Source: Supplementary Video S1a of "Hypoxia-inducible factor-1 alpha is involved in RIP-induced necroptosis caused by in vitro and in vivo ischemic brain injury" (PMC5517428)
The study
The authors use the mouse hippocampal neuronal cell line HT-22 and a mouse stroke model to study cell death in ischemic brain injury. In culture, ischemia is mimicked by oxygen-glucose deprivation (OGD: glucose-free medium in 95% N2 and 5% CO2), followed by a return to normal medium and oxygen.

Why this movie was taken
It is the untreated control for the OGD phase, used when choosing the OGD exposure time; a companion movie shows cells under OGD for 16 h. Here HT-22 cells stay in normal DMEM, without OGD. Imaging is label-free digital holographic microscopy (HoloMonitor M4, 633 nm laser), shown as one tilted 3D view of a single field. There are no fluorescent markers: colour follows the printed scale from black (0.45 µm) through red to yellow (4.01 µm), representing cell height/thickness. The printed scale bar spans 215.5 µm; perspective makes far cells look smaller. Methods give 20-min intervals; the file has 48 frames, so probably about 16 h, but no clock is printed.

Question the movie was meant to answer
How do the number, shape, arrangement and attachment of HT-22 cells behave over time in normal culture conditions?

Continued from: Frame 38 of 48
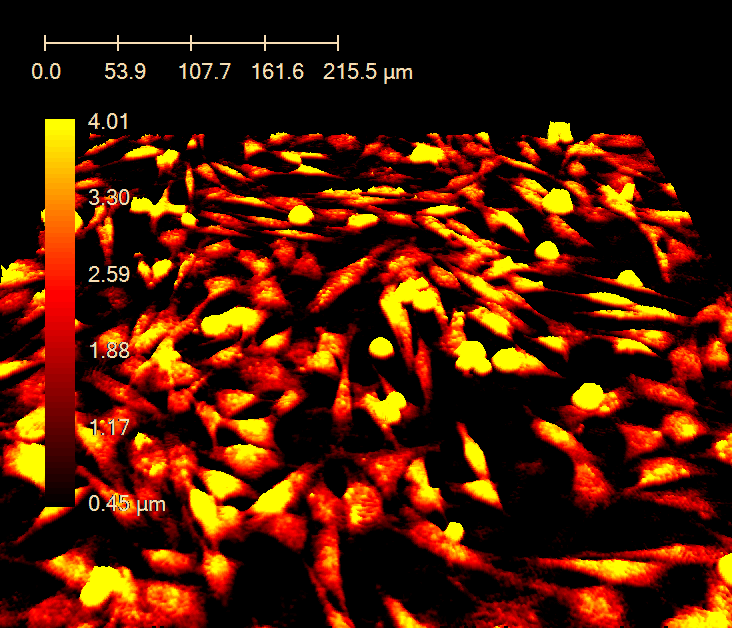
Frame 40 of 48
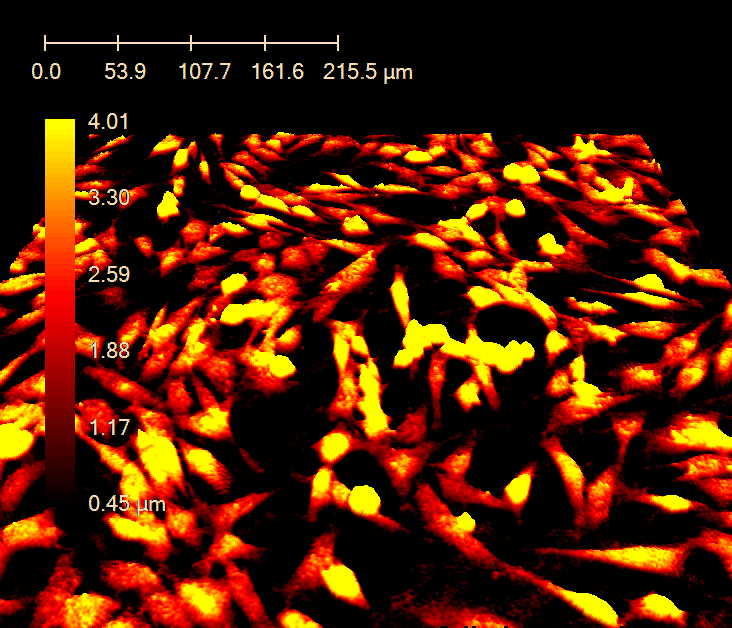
The culture completes another probable division in the centre. The smooth cell that had been round for two frames is replaced by two smaller, even round cells, and one frame later thick, elongated bodies occupy that ground. At least some are probably respreading daughters, though neighbours crowd in and obscure their identities. Farther back, another round cell becomes a touching pair, then lower, elongated shapes. Right of mid-field, a round cell becomes slightly lobed and gives way to tapered, attached cells, so it regained its grip whether or not it divided.

The interphase cells also pull hard on their contacts. Beside the dividing cell, a thick arch persists for one frame, then becomes part of a tall, lobed bridge reaching neighbours to its right; contraction and crowding are likelier than fusion. Toward the front, a long spindle crosses the opening for one frame and is gone in the next. Two smooth, tall cells now stand nearby, perhaps entering mitosis or retracting.

Near the front left, the lobed mass lowers into attached cells. The small compact cell remains unspread, without general detachment.

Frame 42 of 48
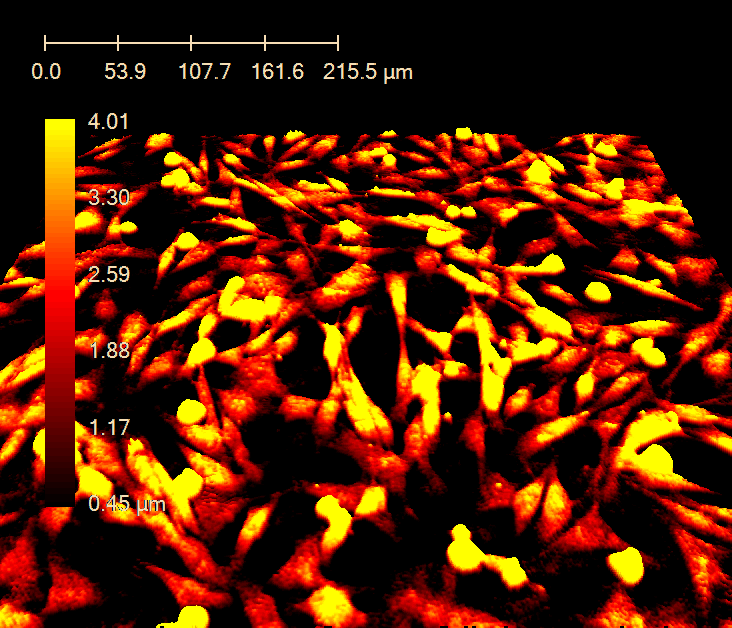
The culture sends several cells through probable division together. At the near right, spindles and thick cells give way to two smooth, round cells in one frame. In the next, the left one is replaced by two tall bodies joined by a narrow strand. This fits late cytokinesis, the strand perhaps being the last intercellular bridge, though a retracting process could look similar; its neighbour stays rounded. Farther back on the right, another round cell becomes a touching pair. In the near centre, three touching round bodies, possibly a new pair plus a neighbour, become thick, attached shapes within a frame.

The tall, lobed bridge in mid-field thins and separates into elongated cells with long processes, supporting contraction and crowding over fusion. At the right, an arched cell thickens and a large round cell appears against it, origin unclear.

The small compact cell keeps its place, now touching one of the probable daughters. Rounding is still scattered and mostly followed by respreading, without general detachment.

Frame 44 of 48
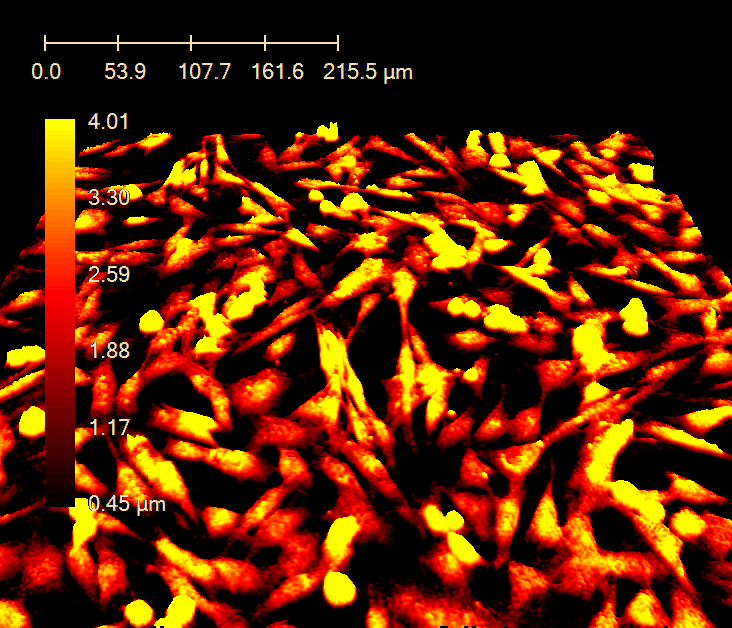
The culture resolves another of its ambiguous round cells as a probable mitosis. The large cell against the arched neighbour at the right becomes a touching pair in one frame; by the next, a thick body lies drawn out beside that neighbour and a separate round cell stands nearby, perhaps the two daughters regaining grip at different rates. Left of mid-field, a round cell likewise gives way to two touching lobes, then to lower, spread cells bordering an opening.

At the near right, the strand between the two tall bodies is lost within one frame. Abscission or process retraction could explain this, and the right-hand body cannot be followed with confidence. Its round neighbour is probably replaced by a pair, then by lower attached shapes. The small compact cell still touches a tall neighbour, unspread.

Behind them, a lobed mass separates into a touching pair and another lobed body, possibly dividing, while a thick front cell rounds and stays round. Interphase cells extend into much of the near-central open ground, without general detachment.

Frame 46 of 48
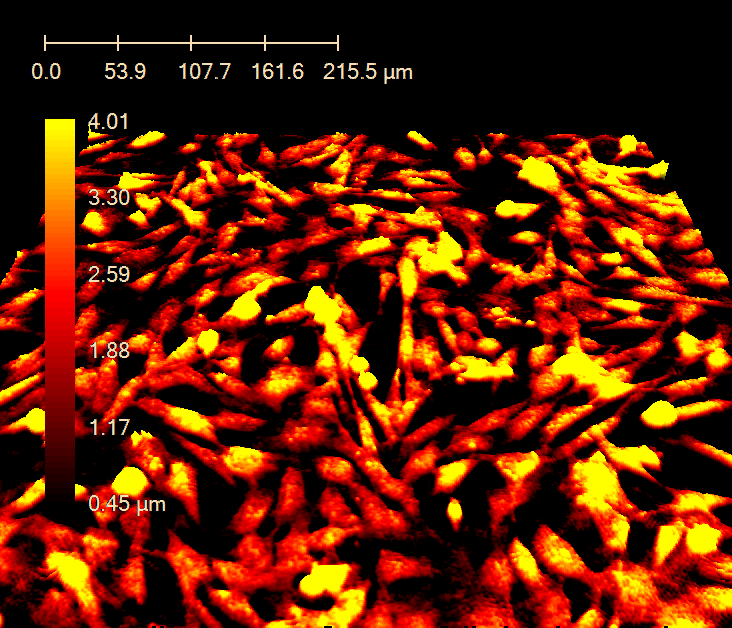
The culture brings more of its flagged round cells through probable division. The thick front cell that had rounded and stayed round becomes a touching pair in one frame, then a pair of thick, angular bodies, as daughters regaining grip would. Left of mid-field, a round cell follows the same sequence before lower shapes fill its place. The touching pair and lobed body behind the small compact cell also give way to lower, attached cells.

In the centre, part of the spindle bundle is replaced by two round cells within one frame. The lower is then succeeded by two smaller, adjacent round bodies, probably daughters, while a thick, elongated body occupies the upper one's place.

At the near right, the curved tall cells draw into a peaked mass, then broaden and partly separate, consistent with brief contraction or crowding. A newly rounded cell behind them stays round. The small compact cell, now isolated and slightly tapered, remains attached but hardly spread.

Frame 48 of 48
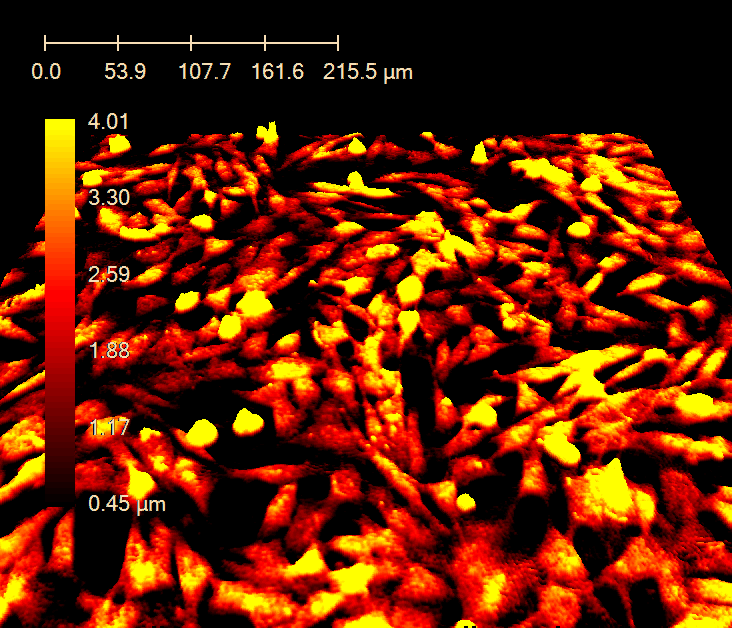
The untreated culture ends as it began, attached, mobile and dividing, but far more crowded. In the centre, the two small round bodies become thick, then merge visually into a bundle of lower, attached cells, as daughters rebuilding adhesions would. The long process beside them draws into a teardrop with a thin tail, then a short, compact body, probably because its far adhesions released and actomyosin pulled it in. Left of mid-field, two touching round cells appear in one frame and stand apart, still round, in the next. They are probably daughters, although no rounded parent was captured. A round cell beside the peaked near-right mass elongates and looks lobed, possibly dividing.

The small compact cell near the front loses its taper and rounds again, so that shape change was not lasting spreading.

Several other cells finish rounded with their fate unknown. Across the film, cells at least about 1 µm tall go from covering roughly 30% of the field to roughly 60%. Repeated probable divisions and respreading without general detachment make growth the likeliest cause, though migration across the edges and overlap prevent a firm count. This is the baseline for judging deprivation.

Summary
HT-22 cells hold themselves flat with integrin adhesions linked to actin. They crawl by protruding in front and contracting behind, and probably loosen that grip to divide, as other adherent cells do when mitotic CDK1 dismantles focal adhesions (PMC9106588). With glucose and oxygen available, this population kept doing all of these over roughly 16 h (48 frames at about 20 min).

At the start it was a subconfluent layer of spindles and polygons with scattered tall, round cells. From the first hour, round cells were repeatedly replaced by touching pairs, usually within a frame or two, and then by thick, spreading cells, as expected for mitosis, cytokinesis and re-adhesion. Clear examples fall near 3, 5, 8 and 12 h (frames 10, 17, 24, 36). Meanwhile interphase cells exchanged neighbours, opened and closed gaps, and stretched processes that later broke or retracted. Ragged masses near 7 and 10 h (frames 21, 31) recovered spread shapes. Ground covered by cells at least about 1 µm tall dipped from 30% to 25% in the first 2 h, then rose to about 60%, so roughly two fifths was still open or only thinly covered at the end, with several round cells unresolved.

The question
The movie answers it partly: clearly for attachment, shape and arrangement, less so for number. Most cells stay attached throughout, and rounding is scattered and usually followed by respreading (frames 5–8, 22–24, 33–36). Shapes cycle between spindle, polygonal and round, while contacts form and break (frames 29–31, 36–38). Covered ground doubles, and a rough automatic count of height peaks in the middle and near field rises about 1.8-fold (an undercount where cells overlap). Repeated probable divisions make growth the likeliest cause, though spreading and migration could contribute, and the tilted view hinders a true count. Rounding alone does not prove mitosis, since interphase cells losing adhesion also round up and leave retraction fibres (PMC10165398). A few single-cell deaths could be missed. The movie alone cannot show the effect of deprivation; in the companion movie under deprivation, on a slightly different height scale, cover ends slightly lower than it began instead of doubling.

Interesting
Two small compact cells stay round far longer than ordinary mitosis, with different ends. The one near the front keeps its place and size throughout (frames 1, 17, 29, 38, 48), tapering only briefly near frame 46. The one left of mid-field stays unchanged for nearly 6 h, then is replaced by two half-sized bodies (frames 18–19); one probably stays compact for about 4 h more before lowering (frame 31). A stalled mitosis that finally divided, or injury with partial break-up and recovery, could explain it, and a neighbour's swap is not excluded. I am confident that both persist, but unsure why. Viability dye, annexin V and a labelled chromatin or FUCCI marker would distinguish these.

Several cells divide close together in time (around frames 36 and 42), but a rough automatic count of isolated round cells shows no burst there: it fluctuates throughout, between about 5 and 17. Chance in a growing population is therefore enough to explain it. Tracking division times and lineages across fields and comparing them with a random model would test for real synchrony.

Spindles form locally parallel streams in the far mid-field, where alignment is strongest around frames 32–38 and weaker again in the fullest frames; across the field, alignment falls as the layer fills late on. Crowding alone therefore does not explain the streams here. My confidence is moderate, because the tilted view distorts angles. Top-down orientation maps at different densities, with and without myosin inhibition, would test this.

